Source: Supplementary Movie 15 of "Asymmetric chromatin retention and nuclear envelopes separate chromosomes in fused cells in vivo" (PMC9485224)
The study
In intact, dissected brains of third-instar Drosophila larvae, the authors use a 532 nm pulsed laser to make a small lesion between a neuroblast (NB, a large neural stem cell) and an adjoining ganglion mother cell (GMC, its smaller differentiating daughter). GMC chromatin enters the neuroblast, making a hybrid cell. They ask how chromatin of the two origins behaves.

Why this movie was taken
It belongs to the part that assesses how accurately chromosomes are segregated in wild type hybrid cells. One panel, greyscale: His2A::GFP, a histone marker, labels chromatin in the hybrid and in surrounding cells. In the paper's figures blue marks neuroblast (endogenous) and orange marks GMC (ectopic) chromatin; the blue and orange arrows here probably follow this code, but no legend for them was available. The magenta arrowhead is also unexplained. Live spinning disc confocal; clock h:mm:ss, from 0:03:00 to 0:48:00 in the usable frames, roughly 30 s per frame (inferred). Scale bar 1 µm. The cell cycle stage at fusion is not given.

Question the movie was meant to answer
How is chromatin of the two origins distributed in a hybrid cell over time, and what nuclei are present afterwards?

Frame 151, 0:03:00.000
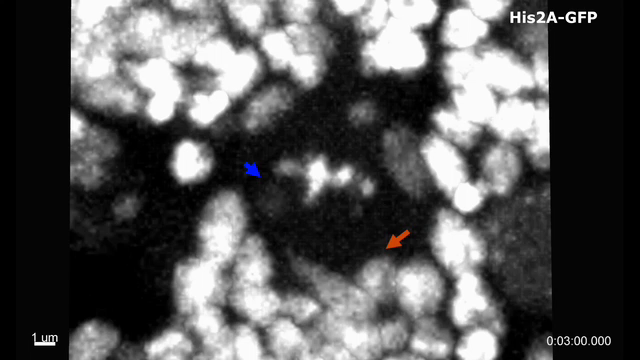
The large dark territory in the middle is the neuroblast, a stem cell that divides asymmetrically to renew itself and bud off a small GMC, which normally divides once more into neurons or glia. The movie's opening key assigns the blue arrow to neuroblast chromatin, the orange arrow to GMC chromatin and the magenta arrowhead to merged chromatin; these are the authors' identifications, since His2A::GFP marks all chromatin alike. The crowded small nuclei bordering the cell are probably earlier progeny. Normally membranes keep each genome with its own spindle. Laser fusion breaches that barrier, so one cytoplasm holds two chromatin sets that may differ in condensation and cell cycle stage. The test is whether the spindle captures and segregates both, and whether they end in common or separate nuclei.

The neuroblast already appears to be in mitosis: its chromatin is compacted into irregular bright clumps in a rough row about 4-5 µm long, with no rounded nucleus around them. This fits prometaphase or an uneven metaphase plate in this optical section; the spindle is unlabelled. The GMC chromatin, at the orange arrow, is a dimmer, rounded nucleus at the cell's edge, so it looks less condensed. The frame does not show whether the two cytoplasms are already joined, or whether that nucleus has entered the neuroblast.

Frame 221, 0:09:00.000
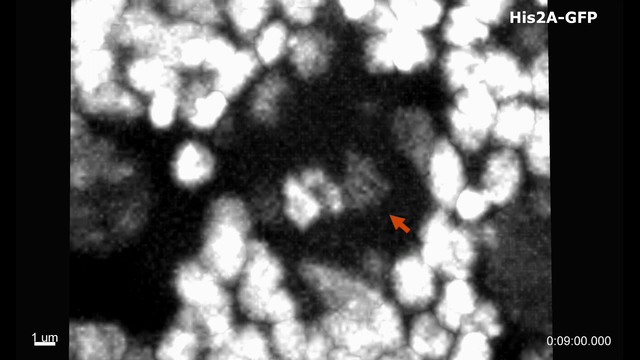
The two cells now share one cytoplasm: the GMC nucleus bulges from the neuroblast's edge at about 5 min and stretches inward with a narrow tip leading. The tip touches one end of the neuroblast's chromosomes by about 6:30, and by 8 min the rest has followed and rounded up beside them, a shift of about 3 µm in 3 min. The drawn-out shape suggests a pull or flow through the breach. Microtubule motors or cytoplasmic pressure could do this; neither is labelled.

Meanwhile the neuroblast's clumps congress into a compact plate, so the earlier row was probably prometaphase, and the arriving nucleus does not visibly scatter it. At 9 min, about 2.5 min after first contact, the plate opens into bright masses around a dark gap, either early anaphase or a ring-shaped plate tilted toward us. An unfused neuroblast filmed in the same study makes similar rings just before its chromatid sets part, which favours anaphase onset.

The GMC chromatin stays diffuse and dimmer beside it, apparently not condensed like its neighbour despite the mitotic cytoplasm. Its fading may reflect spreading or a shift out of focus. Contact alone does not show spindle capture.

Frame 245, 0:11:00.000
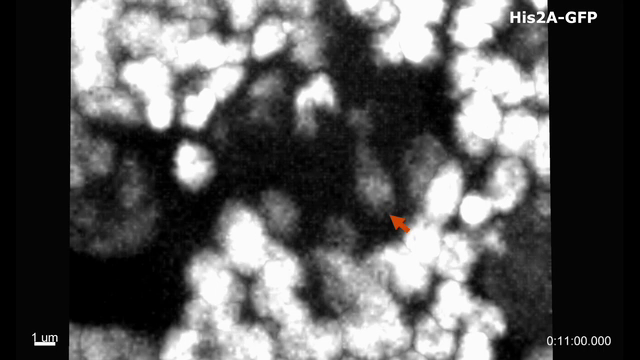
The neuroblast carries out anaphase, sending its sister chromatids toward opposite poles while most of the GMC chromatin stays behind. At 9:30 the neuroblast's chromatin lengthens into two masses joined along their sides, settling the earlier ambiguity in favour of early anaphase. By 10 min they are apart: one set is a V with trailing arms, as expected when kinetochores lead toward a pole, and its sister has moved the other way to the bordering small nuclei. The V travels about 3 µm in 1.5 min, then compacts. The sister is lost among those nuclei from 10:30, so equal segregation cannot be judged.

The GMC chromatin neither splits into two matching sets nor keeps pace. It remains a diffuse mass near the orange arrow while a thin strand extends from it roughly parallel to the division axis, its faint tip advancing about 1 µm toward the V's pole between 10 and 11 min. This could be partial spindle capture, or an uncondensed nucleus drawn out by cytoplasmic flow or spindle elongation. Apparently, anaphase onset did not wait for this chromatin to condense or align.

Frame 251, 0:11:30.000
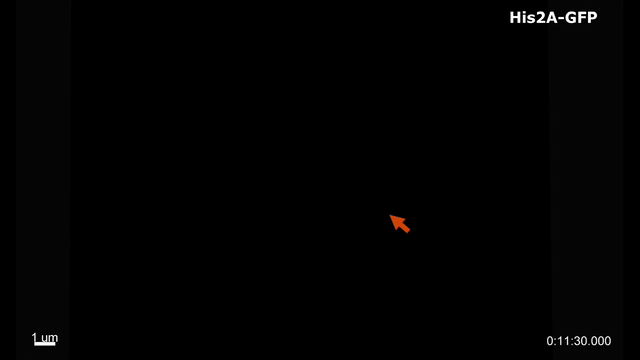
The hybrid cell cannot be followed at this time point: His2A::GFP vanishes at once from the hybrid and from every surrounding nucleus, and brightening recovers nothing. Histones are stably bound in chromatin, and dozens of separate cells would not lose them together within 30 s, so this is almost certainly a missed exposure or blank frame, not chromatin loss, cell death or a response to fusion.

The last readable state therefore remains 11 min, with a compacted neuroblast chromatid set drawn toward one pole and the diffuse GMC chromatin lagging beside the orange arrow with its thin strand. The neuroblast was probably heading into telophase, but this frame cannot show whether its chromatin began to decondense, or whether the strand retracted, broke or was drawn toward a daughter nucleus. The arrow's presence here is annotation and does not show that the GMC chromatin stayed in place.

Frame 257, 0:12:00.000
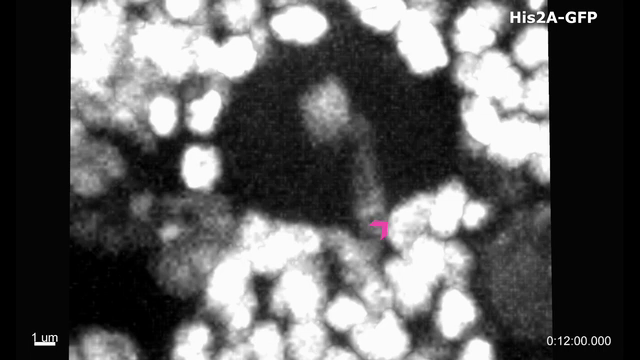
The hybrid cell is finishing division with chromatin still stretched along its axis. The section has changed across the gap: the bordering nuclei, which barely altered from frame to frame before, now have a new arrangement, so structures cannot be matched one to one with 11 min. A dim, rounded mass a little over 2 µm across lies well inside the large cell. From its side a fainter strand runs roughly 4-5 µm to the bordering small nuclei, ending at the magenta arrowhead. The mass is probably the retained neuroblast chromatid set in telophase, softening from the compact form seen at 11 min, although its identity is inferred and the new plane could also blur it.

The strand is probably GMC chromatin that did not segregate cleanly and was drawn out as the spindle elongated. It could also be a bridge of trailing neuroblast chromosome arms. The authors' key calls chromatin at this arrowhead merged, a reading that one histone marker cannot test. If the strand crosses the division plane, it could obstruct abscission, but neither furrow nor membrane is labelled. It appears to touch the mass, which does not prove they share a nucleus. Surrounding nuclei regain full signal, confirming that 11:30 was a blank frame.

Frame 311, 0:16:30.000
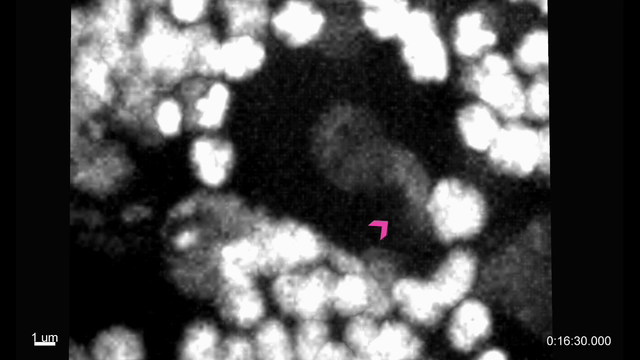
The hybrid cell is leaving mitosis, and the neuroblast chromatin is rebuilding an interphase nucleus with the strand still joined to it. The rounded mass swells steadily from about 2-3 µm to nearly 4 µm and dims while neighbouring nuclei stay bright. This fits telophase decondensation, which spreads the same histones through a larger volume. A darker patch inside at 16:30 may be a re-forming nucleolus.

The strand, probably GMC chromatin, broadens as the mass swells. By 15:00 it is a wide lobe with a blunt end near the arrowhead, and by 16:30 it is a shorter, curved lobe drawn closer to the nucleus. Loss of spindle tension, decondensation and nuclear envelope assembly could together pull it in. The blunt end weakens the idea of a bridge across the division plane, though tissue shift or focus could hide a thin link. Most of this visible chromatin seems retained on the neuroblast side; whether one envelope encloses both parts is unresolved, and the sister nucleus cannot be identified confidently.

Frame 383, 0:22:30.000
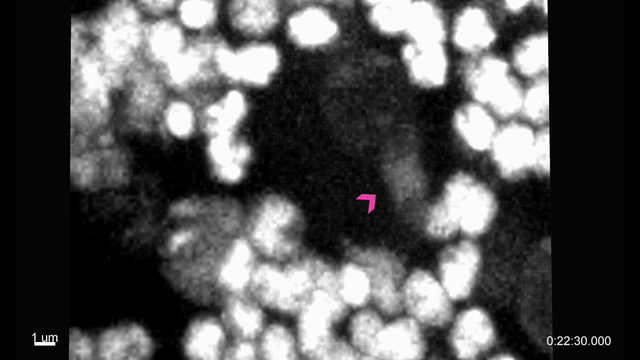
The neuroblast chromatin continues into interphase while the GMC chromatin remains a distinct, denser body, so the two have not visibly blended. The main nucleus expands from nearly 4 µm to roughly 4.5-5 µm and its histone signal halves by about 21 min, then levels off. In unfused divisions the neuroblast nucleus likewise grows after it reseals and its His2A signal weakens as the genome decondenses, while the GMC nucleus hardly grows (PMC8491657). Some fading could still be focus drift, since neighbouring nuclei also shift.

The lobe keeps almost the same signal throughout, so it goes from about twice to more than three times as dense as the main nucleus, and it rounds from a curved band into an oval about 2 by 3 µm. This growing contrast suggests that it expands and decondenses less, perhaps within its own envelope, although a bilobed nucleus remains possible without an envelope marker. It stays beside the main nucleus and shows no sign of being drawn into it.

A moderately bright, rounded nucleus also becomes clearer among the small cells beyond the lobe. It is a candidate for the new GMC's sister nucleus, but its origin was not tracked.

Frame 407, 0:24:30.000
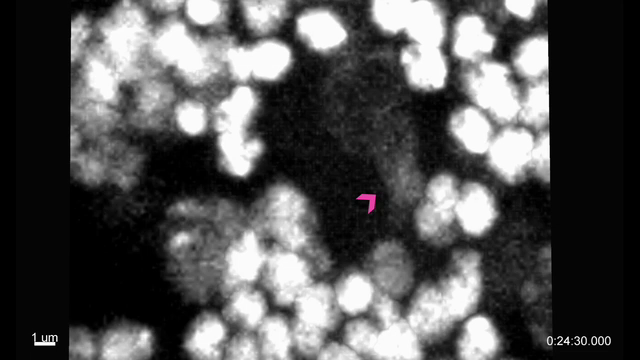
The hybrid cell stays in interphase with little real change. The GMC lobe keeps its histone signal to within about a tenth and its size of about 2 by 3 µm, and is still some 2.7 times as dense as the faint, 4-5 µm main nucleus, against just over three times at 22:30. At 24:30 its inner end grades into that nucleus more gently than before. This could be one bilobed nucleus with chromatin of unequal density, or two adjoining nuclei overlapping in this section. Neighbouring nuclei change outline and position together, so focus or tissue drift probably contributes, and neither mixing nor decondensation of the lobe is shown.

The candidate sister nucleus beyond the lobe resolves by 24:00 into a smooth oval about 2 by 3 µm. Its histone signal lies between the lobe's and that of most small neighbours, as might be expected of a young GMC nucleus reopening its chromatin. It probably came into focus rather than formed now. A dark gap separates it from the lobe, with no visible bridge, but its parentage remains untracked.

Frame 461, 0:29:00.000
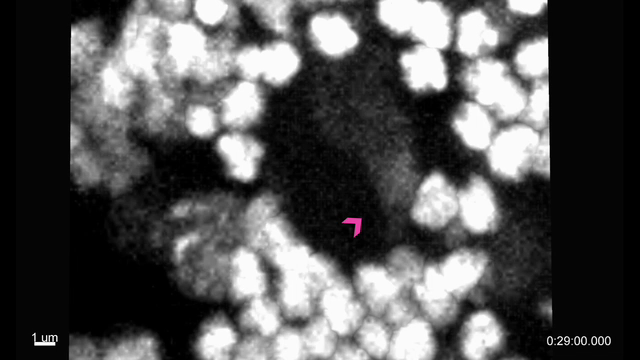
The hybrid cell remains in interphase, and its two chromatin regions keep unequal histone density without visibly mixing. The GMC chromatin stays at the same end of the neuroblast nucleus as an oval of about 2 by 3 µm, about three times as dense as the main nucleus near 26:00 and two and a half times by 29:00, when its inner end grades again into that nucleus. Because the outline comes and goes as neighbouring nuclei shift, the grading is weak evidence for decondensation. A bilobed nucleus and two touching nuclei both remain possible. The lasting contrast does suggest that the GMC chromatin has not opened to the same extent as its neighbour.

The candidate sister nucleus now shows only a small cap among brighter small cells, probably because it moved out of the section.

A separate large nucleus nearby, probably another neuroblast, still carries the bright curved streaks it has shown since 12:00. They have persisted for 17 min without turning into threads, so they are more likely heterochromatin than mitotic condensation; an unfused neuroblast filmed in the same study carries similar patches for about 9 min before condensing. The hybrid's nucleus shows nothing comparable.

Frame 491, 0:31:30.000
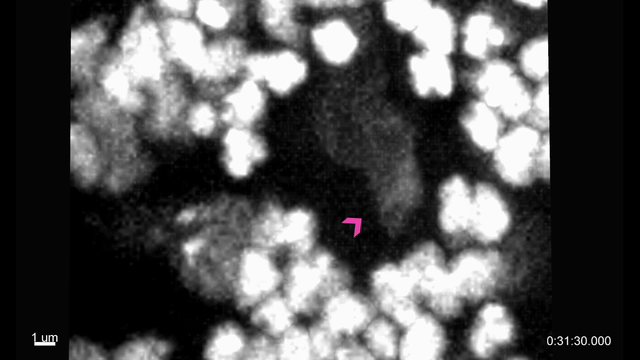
The hybrid cell stays in interphase, with the GMC chromatin still at the same end of the neuroblast nucleus. By 31:30 the two regions form one continuous outline about 8 µm long: a broad, faint main part steps down into a narrower lobe, still about 2.2 times as dense, that tapers past the arrowhead. No dark gap divides them, which modestly favours a bilobed nucleus and fits the authors' label of merged chromatin there. Two nuclei pressed together could look the same without an envelope marker, and the lobe's persistent excess of histone signal argues against full mixing. The contrast has eased mainly because the main part brightened slightly. The sharper outline probably reflects a better focal plane rather than growth, since neighbouring nuclei also shift and change shape.

The candidate sister nucleus can no longer be distinguished among the small cells, so its fate is unreadable here.

The other large nucleus keeps its bright patches while the remaining chromatin stays diffuse, which again favours heterochromatin over mitotic condensation.

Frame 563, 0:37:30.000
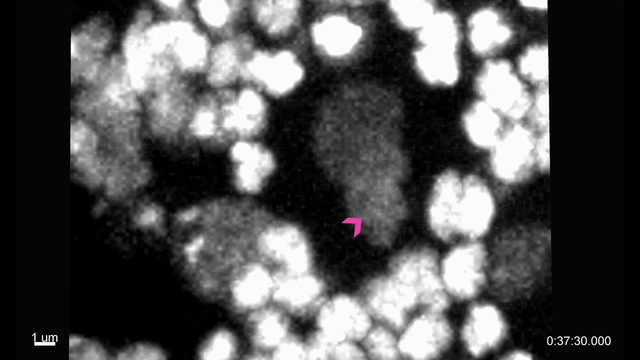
The hybrid cell stays in interphase, and its two chromatin regions come to share one pear-shaped outline while keeping a clear step in histone density. By about 35 min the GMC lobe reaches roughly 3 by 5 µm, larger than at 31:30, and its signal has not been diluted. Over the next two to three minutes the neuroblast part sharpens and brightens by about a third, more than the lobe does, so the lobe falls from a little over twice to about 1.7 times its density. The whole body, about 8 µm long, narrows from roughly 4.5 µm to 2.5 µm with a shallow shoulder and no dark gap. The outline suits a bilobed nucleus, but the lobe's own edge can be followed inside it, so two pressed or overlapping nuclei remain possible without an envelope marker.

Another large nucleus also becomes clearer nearby, so the tissue probably moved through the focal plane, bringing the neuroblast part into better focus. The earlier contrast was therefore probably exaggerated, and the lobe's larger size may partly be a new section. A smaller contrast does not show that the genomes have mixed.

The neighbouring large nucleus keeps its few bright spots, again favouring heterochromatin.

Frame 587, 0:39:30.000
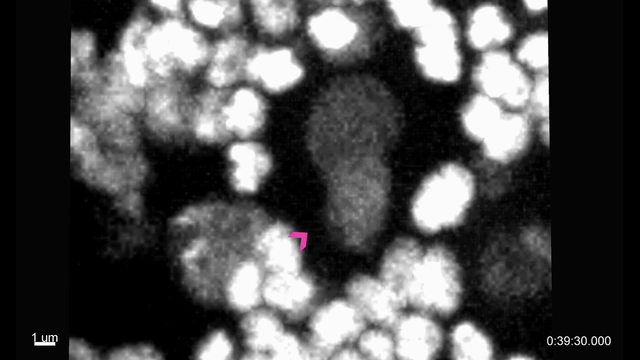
The hybrid cell stays in interphase, and its two chromatin regions show a clearer waist between a round neuroblast part and a denser oval lobe of GMC chromatin. The pear outline gives way over about two minutes to a roughly 4.5 µm sphere and an oval about 3 by 4 µm. The density step changes little: the lobe is about 1.6 times as dense as the neuroblast part, as at 37:30, and the change falls fairly abruptly at the waist instead of grading across it. So the shape in this section changed more than the chromatin did. If the chromatin were freely intermixed, this step should not persist, so each set probably keeps its own territory.

Two nuclei pressed together and a constricted single envelope with separate territories both fit this view. Neighbouring nuclei also change outline, so a new section through the same structure is more likely than active reshaping. There is no dark gap between the parts, and neither shows mitotic condensation.

The arrowhead, which the key assigns to merged chromatin, reappears away from the lobe, so it no longer points closely at this chromatin.

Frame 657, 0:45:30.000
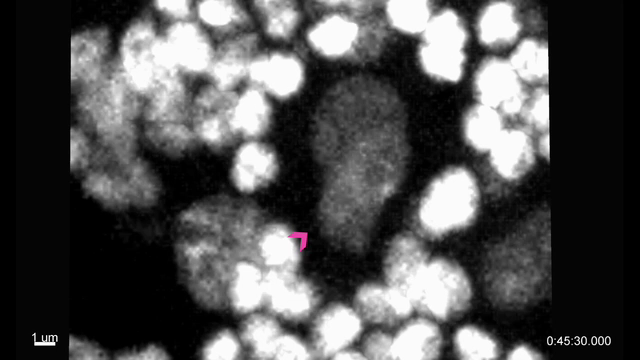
The hybrid cell remains in interphase, and the density difference between its two chromatin regions weakens and then returns. Around 42:30 the GMC region is only about 1.4 times as dense as the neuroblast part, below its 1.6 at 39:30, and the two look most alike so far; by 45:30 it is back near 1.6. By then the denser region also reaches obliquely into one side of the rounded neuroblast part as a band roughly 5 µm long, while the opposite side stays fainter. A change that reverses within a few minutes is more likely a different section than mixing followed by sorting. The denser nucleus could overlap the neuroblast nucleus in depth, or its chromatin could occupy one side of a shared bilobed nucleus. Either way, the waist is probably not a fixed border.

A small bright focus appears at the waist's edge by about 41:00, lengthens to about 1 µm by 44:30, then softens. It is probably heterochromatin entering the section; one focus without wider condensation is weak evidence for mitotic entry. The whole body measures about 8.5 to nearly 10 µm along its length over this time, and another large nucleus nearby becomes clearer, so focal drift contributes.

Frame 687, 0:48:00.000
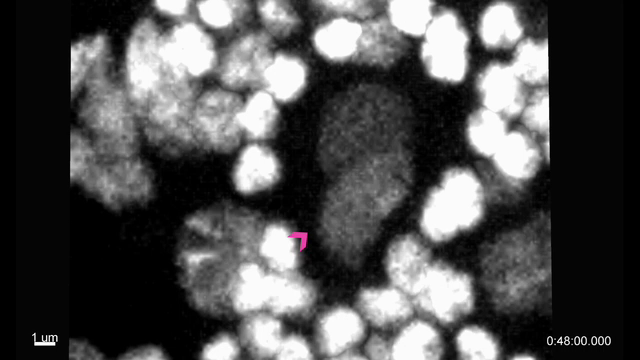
The hybrid cell ends the readable record in interphase with its two chromatin populations still unequal: a faint, round neuroblast part about 4.5 µm across and a denser oval, by the authors' key derived at least partly from the GMC, of about 3 by 5.5 µm. Their border blurs around 46:30, then sharpens by 48:00 into an oblique line where histone density steps up about 1.7-fold, with a notch on one side. Neighbouring nuclei shift too, so this is probably a different section through a stable arrangement. The oval's own rounded edge suits two pressed or overlapping nuclei. A shared envelope with separate territories is also realistic: in another wild-type hybrid of this study, filmed with an envelope marker, one envelope closed around the main mass and drew in a trailing tip, leaving a single folded nucleus.

The focus at the oval's edge persists until 47:30, then fades without wider condensation, which fits heterochromatin better than mitotic entry. About 38 min after anaphase began, the two populations have apparently not intermixed, and equal GMC segregation was never shown.

The neighbouring large nucleus still carries streaks like those seen since 12:00, now with dark clefts but no threads, so heterochromatin remains the better reading.

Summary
A neuroblast normally divides asymmetrically, its spindle giving one chromatid set to itself and one to a GMC. Laser fusion puts a second genome into that division. At 3:00 the neuroblast's chromosomes are condensed, while the GMC nucleus is diffuse at the cell's edge. From about 5 min this nucleus stretches inward; its tip touches the chromosomes by 6:30 and the rest follows by 8 min. The neuroblast enters anaphase at about 9:00-9:30. One set moves about 3 µm poleward by 11 min; its sister moves the opposite way and is lost among small nuclei after 10 min. The GMC chromatin lags and trails a strand, without visibly splitting into matching sets. The frame at 11:30 is blank, and the optical section differs afterwards.

From 12:00 to about 22:30 the retained neuroblast chromatin swells into an interphase nucleus and dims, while the strand, probably GMC chromatin, becomes a denser lobe beside it. The lobe is more than three times as dense as the main nucleus at 22:30, but only about 1.4-1.7 times from 37:30 on, mainly because the neuroblast part brightens. Focus or tissue drift accounts for much of the changing outline. At 48:00 a faint round part and a denser oval lie pressed together, with no later division.

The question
The movie answers partly. The authors' key labels the final chromatin as merged. What the frames show is one continuous body in which a faint neuroblast part and a denser, probably GMC-derived part touch without visibly intermixing; 39:30 and 48:00 show this best. It could be one bilobed nucleus with separate territories or two pressed nuclei; no envelope is labelled. Another wild-type hybrid of the study, filmed with an envelope marker, ended with a single folded nucleus, so one shared nucleus is realistic here. Frames from 9:00 to 11:00 show neuroblast chromatids separating and GMC chromatin lagging, and 12:00-16:30 suggest that most visible GMC chromatin stayed on the neuroblast side. Accuracy cannot be judged: the sister set was not followed, one histone marker cannot distinguish origins, and the blank frame and change of section interrupt tracking. The denser body could even include missegregated neuroblast chromatin.

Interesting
1. The neuroblast enters anaphase within about 2.5-3 min of contact, with GMC chromatin still diffuse. By contrast, another wild-type hybrid of the study keeps its chromosomes on a spindle for over 30 min while dim GMC chromatin sits nearby. Here the GMC chromatin may have lacked assembled kinetochores able to sustain the spindle checkpoint, or it arrived too late to delay anaphase. The timing is clear, the cause uncertain; image kinetochores, Mad2 and tubulin, and compare fusions at different cell cycle stages.

2. The GMC nucleus moves about 3 µm in about 3 min, narrow tip first. Microtubule motors or pressure-driven flow could move it. I am fairly sure of the movement, not the mechanism; depolymerise microtubules, inhibit dynein and track inert cytoplasmic particles.

3. The denser body grows from about 2 by 3 µm at 22:30 to 3 by 5.5 µm at 48:00 without losing histone signal. Neuroblast cytoplasm may be enlarging it: nuclear growth in this lineage appears to depend on the membrane available, and nuclei sharing one neuroblast cytoplasm stay unequally packed when they differ in size (PMC8491657). Undiluted signal during growth could mean replication with new histones. Confidence is low to moderate because focus drifts; measure three-dimensional volume with lamin, photoconverted histones and PCNA.

